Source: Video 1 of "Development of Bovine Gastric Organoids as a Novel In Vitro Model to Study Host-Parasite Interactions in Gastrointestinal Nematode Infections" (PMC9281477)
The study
The authors grow organoids from gastric glands of the calf abomasum (the gastric stomach), characterise them, and test them as a culture model for the cattle stomach nematode Ostertagia ostertagi. Organoids have a single epithelial layer around a central lumen and are grown in Matrigel domes with IntestiCult medium; they are passaged by breaking them into fragments.

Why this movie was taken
It is part of the basic description of organoid growth in culture, with no parasite or parasite product mentioned. It is label-free transmitted light (the caption says light microscopy; the related figure says phase contrast), so there are no markers or colours. One panel, one field. The clock at top left runs from 0.0 to 41.0 h over 83 frames, about 0.5 h apart. Scale bar 100 µm. The donor calf, passage and exact day of culture are not given for this movie.

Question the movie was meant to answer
Does the shape and arrangement of the organoid tissue change over about 40 h in culture, and if so how and when?

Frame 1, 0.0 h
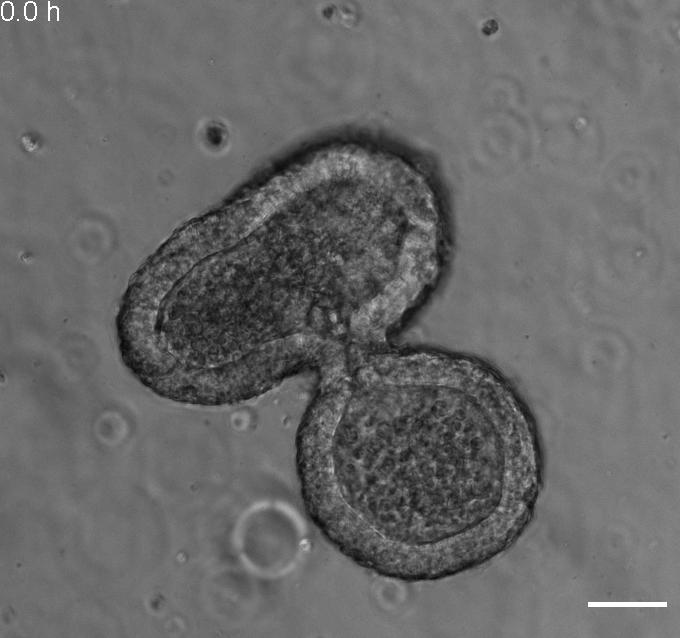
Abomasal gland stem and progenitor cells have built a closed epithelium here: one layer of cells around a lumen. In sheep abomasal organoids grown the same way, actin staining places the apical side toward the lumen (PMC8456012), leaving the basal side against the gel. Growth factors in the medium sustain division, while ion and water transport, mucus secretion and shed cells probably fill the lumen; tight junctions hold that content in. Shape then reflects a balance between luminal pressure, cell number, actomyosin tension and the resistance of the gel. The movie asks whether that balance shifts over about 40 h, with no parasite involved.

At the start the tissue is established and polarised rather than a fresh fragment. Two lobes, one elongated (roughly 470 µm long) and one nearly round (about 305 µm), have walls some 50 µm thick. Such a wall suggests tall columnar cells, and the sharp inner line probably marks their apical surface. The dark, granular centres could be shed cells and mucus, but epithelium above and below the focal plane also contributes to that texture.

A short neck, about 95 µm across, joins the lobes. On one side the wall of the elongated lobe curves without a break into the wall of the round lobe, and a dark seam runs along the middle of the neck from one lumen to the other. That is how one continuous epithelium with a nearly shut channel would look, so the lobes are probably joined, by incomplete constriction, budding or an earlier fusion. One frame cannot choose among these, or show whether fluid passes.

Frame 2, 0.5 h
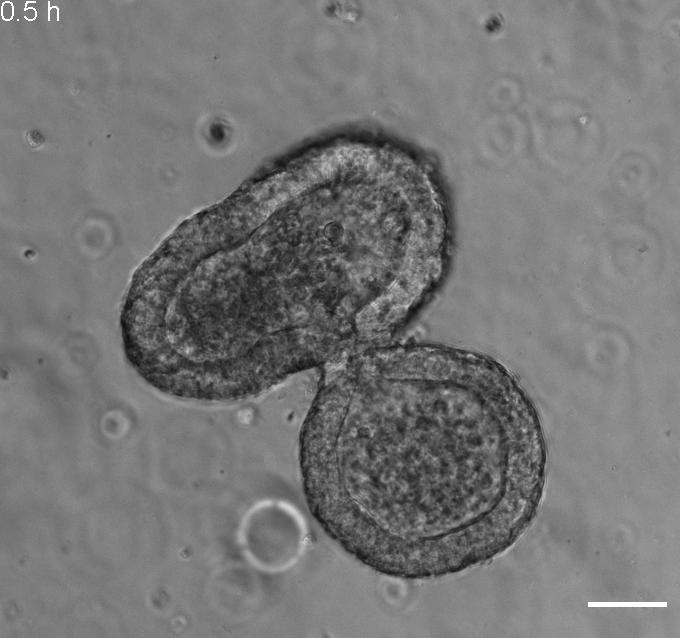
The epithelium holds its architecture over this half hour. Both lobes keep their thick wall and filled centre, and the neck still joins them, so luminal pressure, wall tension and gel resistance appear close to balanced. Thirty minutes is also short against a mammalian cell cycle of many hours, so division could add little tissue yet.

The elongated lobe's inner border looks somewhat displaced inward at its far end and more indented along its outer flank. Cells there could be contracting or lengthening, but the edge contrast changed too, so a different focal plane may account for this; I would not call it remodelling. A round body about 25 µm across, now distinct over the lumen, could be a shed cell or one in the overlying epithelium, and its appearance does not show that extrusion has just happened.

The neck has neither widened nor pinched, still spanning about 95 µm. The seam between the two lumens is fainter but can still be followed, so a nearly shut channel remains the likeliest arrangement, with budding, constriction and earlier fusion all possible origins.

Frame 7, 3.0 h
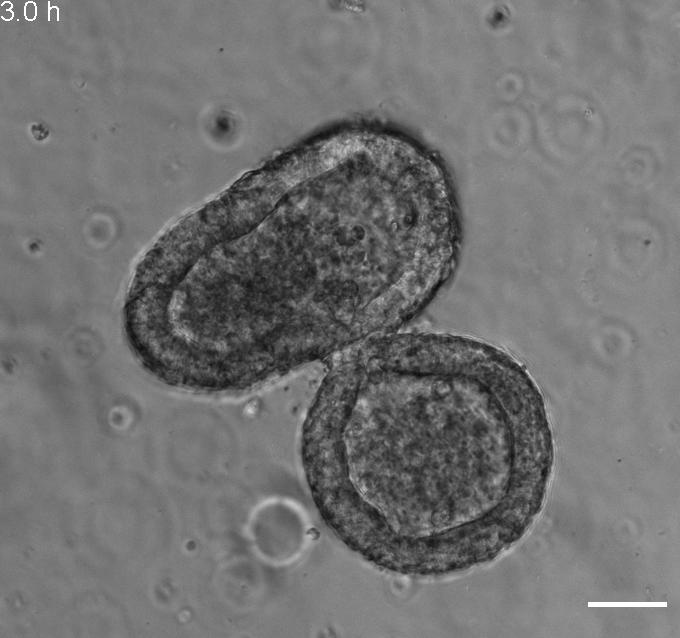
The elongated lobe's epithelium is rounding toward a smoother oval. Its outer waist, about 7 µm deep at first, becomes shallower over the 2.5 h without quite disappearing, and its flank beside the neck straightens. The inner border still bends at the waist, so the wall there looks thicker. Cells there may have lengthened or crowded together while actomyosin tension evened the basal contour, though slight tilting of the lobe could contribute. The elongated lobe does not enlarge and the round lobe widens by only 2–3%, so reshaping explains this better than growth.

At the neck, an edge running across the junction appears by about 1.5 h, where the tissue had seemed to merge, so the elongated lobe's wall now looks more continuous. The seam that led from one lumen to the other is weaker, while the neck keeps its width of about 95 µm. The lumens could be closing off from each other without the neck narrowing outside, but the focal plane has also shifted, and a different plane could reveal the same edge between walls that were always separate.

Round bodies over the elongated lumen regroup within half-hours, which fits mobile shed cells in the lumen, although overlying epithelial cells shifting through focus remain possible.

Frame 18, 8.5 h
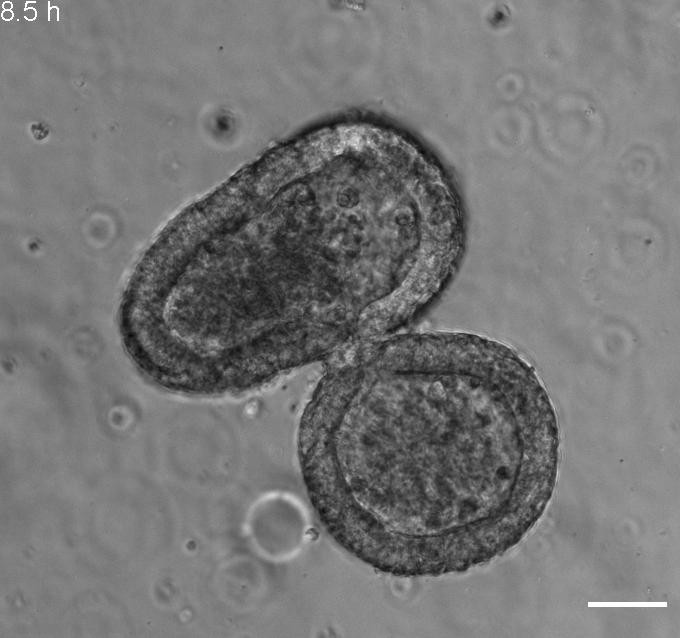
The round lobe's epithelium is giving way slightly around a filling lumen: from 3.0 to 8.5 h its lumen widens by roughly 8%, its inner contour loses its corners, and the organoid broadens by about 3% as the wall thins by only a micrometre or two. This gradual change fits fluid secretion raising luminal pressure and stretching the cells sideways. Division may contribute, but growth alone would not require thinning, and a focal shift could exaggerate it. The elongated lobe starts to enlarge too, lengthening by about 10 µm and broadening by a few percent, and its outer waist is down to about 2 µm by 5–6 h.

In the elongated lobe, the wide end becomes clearer from about 6 h while dense material remains in the narrower half, so the contents are probably redistributing. Many round bodies regroup, as loose shed cells would, but one near the wide-end wall barely moves and may be attached or within the epithelium.

The neck persists without pinching. The edge I saw crossing it at 3.0 h is now less distinct, the elongated lobe's inner border points toward it, and a dark line runs into it again. The lumens may therefore still be linked by a nearly shut channel, and the edge at 3.0 h may have belonged to another focal plane; a shared lumen remains unproven.

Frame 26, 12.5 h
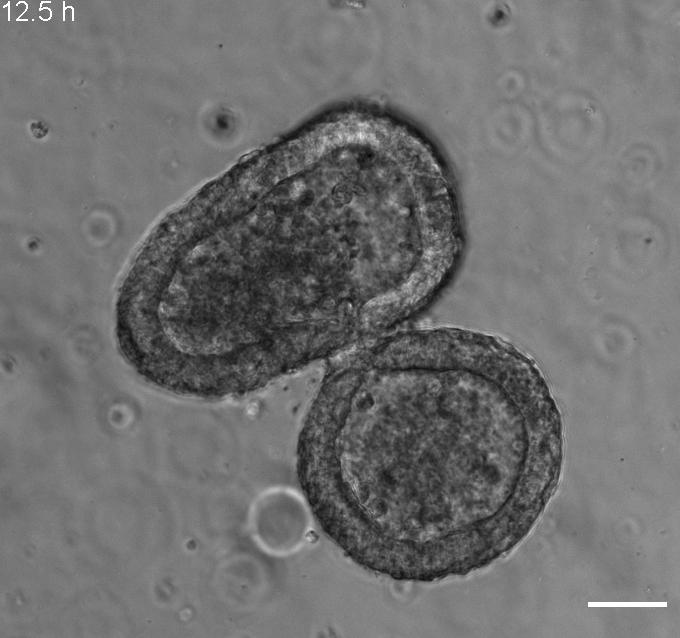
Both lobes are enlarging while their epithelium stays thick, so tissue is probably being added as well as stretched, and the elongated lobe now leads. From 8.5 to 12.5 h its length grows by nearly 10 µm and its narrower half broadens by about 6%, with the outer flank moving outward by 6–10 µm. The round lobe's outer diameter and lumen each widen by only about 2%, and its wall no longer thins. Division with continued fluid secretion would do this, though no mitoses are resolved and tilt could contribute.

Cells or cell-sized bodies gather where the elongated lobe's lumen dips toward the neck: a small bright one by 10 h, a clearer cluster near 11 h, a changed group at 12.5 h. One was already there at 8.5 h, so this recess probably collects shed cells, though local cells may be extruding. Several bodies farther in stay nearly in place for hours, unlike the earlier regrouping; mucus or epithelial attachment may hold them. One looks ragged by 12.5 h, perhaps a dying cell breaking up.

The neck persists, but the round lobe's apical border now runs more continuously beneath it, arguing against an open lumen connection in this plane.

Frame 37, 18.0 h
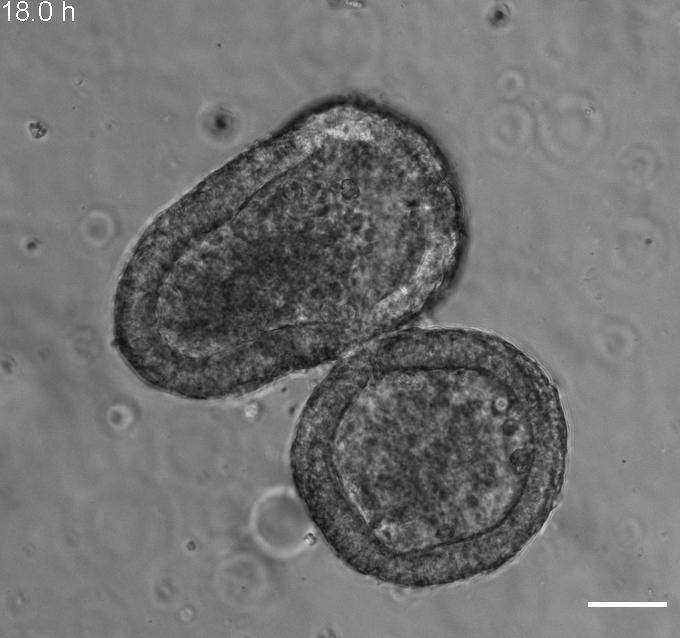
The round lobe has resumed inflating: between 12.5 and 18.0 h its lumen widens by about 5% while its outer diameter gains 3%, so its wall thins from about 48 to 45 µm, mainly on the sides away from the neck. Continued fluid secretion could stretch the epithelium this way, with division adding cells; neither is seen directly. The apical outline becomes more angular, so the tissue is not yielding like an evenly stretched balloon; stiffness or cell height probably varies around it. A round body sits by its apical border from about 14 h, with three there by 18.0 h, which may be shed cells.

The elongated lobe keeps broadening, by about 4% across its narrower half with the outer flank moving outward by 8–10 µm, while it hardly lengthens. Its outer waist stays within 2–3 µm, too shallow to call a returning constriction. Its wide-end apical border blurs, probably through tilt or focus. The "ragged" body at 12.5 h resolves into clustered round bodies by 13.5 h, weakening my dying-cell reading.

At the neck, the elongated lobe's inner border looks more continuous and a bright seam again separates the two walls along part of the junction. That favours walls lying against each other over a shared lumen in this plane.

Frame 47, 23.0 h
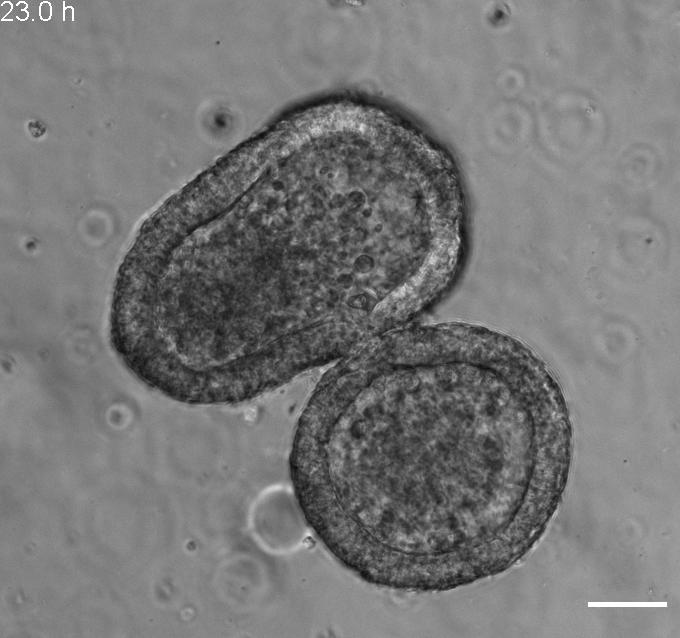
The round lobe's lumen keeps filling, and its apical outline is rounding. Between 18.0 and 23.0 h the lumen and the outer diameter both widen by roughly 3–4%. The corners soften and wall thickness becomes more even, with no net thinning. Continued fluid secretion with some added tissue would fit, and cells may have evened out their height or tension, so the angular shape at 18.0 h was temporary. The elongated lobe grows at least as much: its narrower half broadens by about 7%, it lengthens by some 10 µm, and the outer flank moves outward by about 10 µm with almost no waist left. Both lobes enlarging together suggests a general gain of fluid and tissue, not a local bulge.

In the elongated lobe's wide end, separate round bodies about 20–25 µm across become clearer. One stays nearly in place throughout and another from about 20 h, so these are probably shed cells held in mucus, or cells still attached to epithelium. Better focus may explain part of their increase. A body near the neck at 19.0–19.5 h disappears, and a lens-shaped pair is there at 23.0 h.

The elongated lobe's wall again looks interrupted at the neck, while the round lobe's apical border still closes below it, so whether any channel remains is unclear. The junction keeps its width of about 100 µm.

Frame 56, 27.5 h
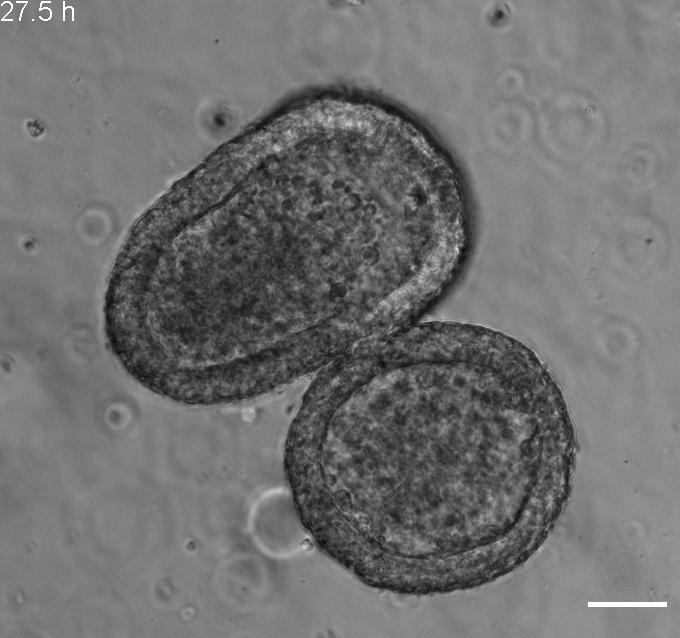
The elongated lobe's epithelium is giving way along its whole outer flank. Between 23.0 and 27.5 h that flank moves outward by about 8–12 µm and the lobe broadens by about 4–5%, while it lengthens by only about 6 µm, and hardly any waist is left. The apical border beneath shifts outward with it. Fluid pressure stretching the cells sideways, with some added tissue, would fit; relaxing tension around the middle or tilt could contribute. The round lobe keeps inflating slowly, its outer diameter widening by about 2% and its lumen by about 3%, with no clear loss of wall thickness.

Near the neck, the lens-shaped pair becomes a clumped group by 24.5 h and is lost by 25.0 h, as shed cells dispersing or leaving focus would be. Another body sits against the narrow half's apical border from 24.5 to about 27.0 h, and bodies now indent the round lobe's border; these may be extruding cells or shed cells resting there.

The junction between the lobes, about 100 µm across until 25.5 h, reaches roughly 135 µm by 27.5 h as the cleft on the narrow half's side closes inward. The two enlarging walls are probably being pressed together, with no sign of pinching or of an opening lumen connection, though overlap in depth could also hide the cleft.

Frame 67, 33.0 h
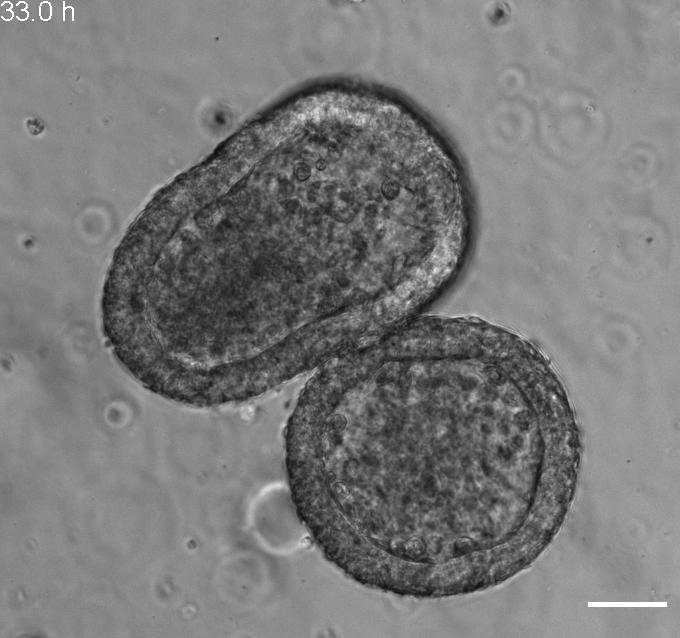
The elongated lobe's epithelium is yielding slightly at its ends while its middle resists. Between 27.5 and 33.0 h the wide end moves outward by about 5 µm, the middle of the outer flank does not advance, and a waist reappears after 30 h, deepening from under 2 to about 4 µm. The apical border beside the neck also bows inward, with a thicker wall. Fluid pressure and added tissue could push the ends outward while taller or more contractile cells hold the middle, though tilt could contribute. The round lobe widens by another 2–3%, with its lumen still filling.

Near the neck, small bodies at 29.5–30.0 h become a larger, ragged cluster by 32.0 h and are gone by 33.0 h. Such clusters have recurred here, fitting repeated extrusion or a recess that briefly traps shed cells. At the wide end, a curved outline from 29.5 h resolves into a round body by 31.0 h and stays nearly in place, while several bodies now line the round lobe's apical border. Cell shedding probably continues, but no extrusion is resolved.

The lobes remain joined across roughly 140 µm, their two walls now lying side by side along the junction.

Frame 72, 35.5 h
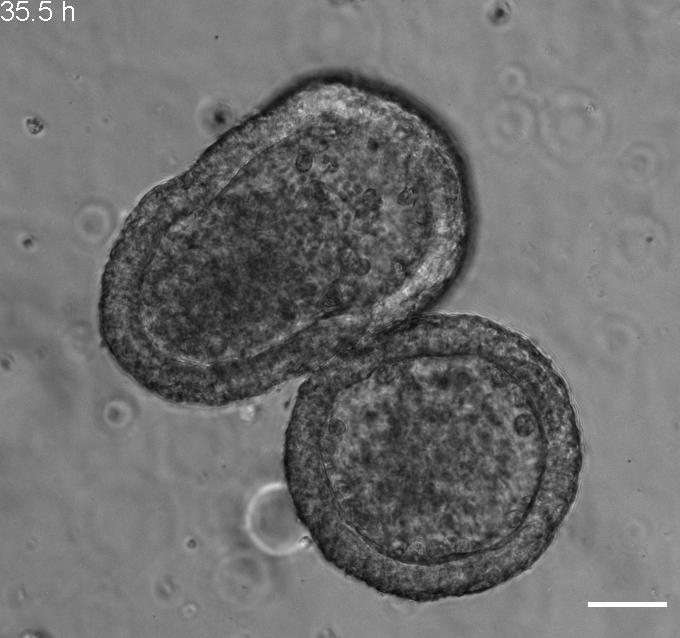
The elongated lobe's middle is holding back, or tightening, while both ends bulge, so it is becoming more two-chambered. From 33.0 to 35.5 h the outer waist deepens from about 4 to 5 µm, most clearly from 34.0 h, and the apical border opposite it, beside the neck, bends farther inward. Indentation on both sides makes a ring of more contractile or stiffer cells plausible, with luminal pressure pushing out the softer ends. Early gland-like folding is also possible, but a waist has filled out before in this lobe, and tilt could exaggerate it.

The round lobe enlarges by only about 1–2%, and its apical border beneath the neck changes from flat to arched, as continued filling would produce. On the side away from the elongated lobe, a body pressed against the apical border from 33.5 h looks rounder and freer by 35.5 h. That sequence fits extrusion better than earlier cases, though a shed cell drifting off the wall would look similar.

Bodies gather again near the neck. The junction itself neither pinches nor visibly opens but lengthens, from about 140 to 170 µm, as the two bulging lobes press together or overlap more.

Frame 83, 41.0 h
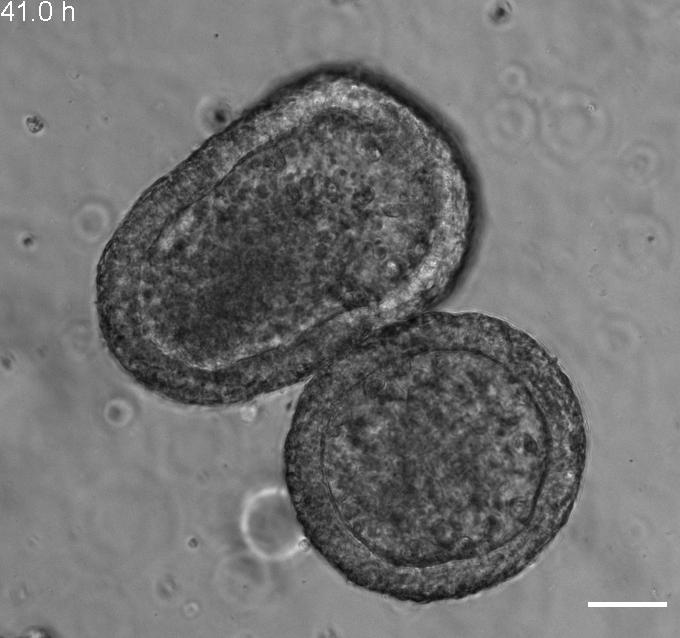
The elongated lobe's epithelium is yielding again at its waist: from about 38 h the outer indentation fills out, and by 41.0 h that flank is nearly straight while the wide end has moved outward by about 7 µm. Luminal pressure with added tissue and relaxing tension would fit, though tilt could contribute. The two-chambered trend I described at 35.5 h was therefore not sustained, which weakens the case for a stable contractile ring or gland-like folding. The apical fold beside the neck persists, so neighbour contact may restrain that side.

The round lobe widens by another 1–2%, more slowly than earlier, its wall still thick. The body I thought freed at 35.5 h stays beside the apical border until about 37.5 h and is then lost among others, leaving extrusion unproven. In the elongated lobe, one body near the wall beside the neck also barely moves throughout, suggesting attachment or trapping in mucus.

Across 41 h, both organoid lobes enlarge steadily while the elongated lobe's waist comes and goes. The neck of 0 h has become a contact about 170 µm long, with two walls lying against or over each other. It neither separates nor visibly opens, so lumen fusion did not happen in view, but lobes that began as one epithelium and closed off remain as possible as two adhering organoids.

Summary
The abomasal epithelium behaves as a sealed, growing shell: its cells enclose a lumen, and shape follows the balance of cell number, luminal pressure, cell tension and gel resistance. From 0 to 41 h the round lobe widens from about 305 to 376 µm and its lumen from about 210 to 282 µm, slowing in the last 5 h, yet its wall stays near 45–50 µm thick. The epithelium must therefore have gained tissue as the lumen filled; division and fluid secretion are the likely causes, though neither is seen directly. The elongated lobe enlarges just as much, mainly in breadth: its narrower half widens from about 200 to 275 µm while its length grows only from about 475 to 530 µm. Its outer waist, about 7 µm deep at first, fills by 5–6 h, stays at 3 µm or less until about 30 h, deepens to about 5 µm by 35.5 h and fills again by 41 h. Round bodies, probably shed cells, come and go inside, but no extrusion is resolved. The neck changes too: a stalk about 95 µm across at 0 h, with wall continuous around one side and a seam between the lumens, becomes a flattened contact of two walls, widening after about 25.5 h to about 170 µm by 35.5 h.

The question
The movie answers partly. Shape and size clearly change: the round lobe enlarges by over 20% in diameter, gradually throughout (0, 8.5, 18, 33 and 41 h), while the elongated lobe broadens by over a third, with its waist present early and again at 31–38 h. Basic arrangement does not change: each lobe remains a thick epithelium around a lumen, without new buds, collapse or rupture. The neck becomes a broad contact, but whether the lumens were ever joined is unresolved. One label-free plane cannot identify cell types, confirm a single layer or separate division from secretion, tilt and focus, and one field cannot show how typical this is.

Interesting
1. The round lobe's epithelium expands with little net thinning. Treated as a hollow sphere, its tissue volume rises roughly 1.6-fold, suggesting that growth keeps pace with filling. By contrast, the organoids exposed to larvae or active larval products in the study's fourth video swell within 5 h as their walls thin strongly, as inflation alone would do. In pancreatic organoids too, lumen shape depends on the balance of proliferation and pressure (PMC12807866). I am fairly confident of the nearly constant thickness, less of the volume. EdU labelling, membrane-labelled 3D imaging and blocking division or chloride secretion would separate the causes.

2. The stalk at 0 h looks like continuous epithelium around a nearly shut channel, and later gives way to two apposed walls. The lobes could be one organoid closing off, or two that had touched and partly fused, as chick intestinal organoids do when they collide (PMC6514079). Confidence is low, because focus shifts in the first hours and the lobes may overlap in depth. Dye injected into one lumen, with ZO-1 and laminin staining, would show whether lumens or only basal surfaces meet.

3. The elongated lobe's waist forms twice within about 30 µm of the same place, possibly marking stiffer or intermittently contractile cells. Confidence is low, since it is only a few micrometres deep and tilt could contribute. Live myosin imaging, blebbistatin and z-stacks would test this.

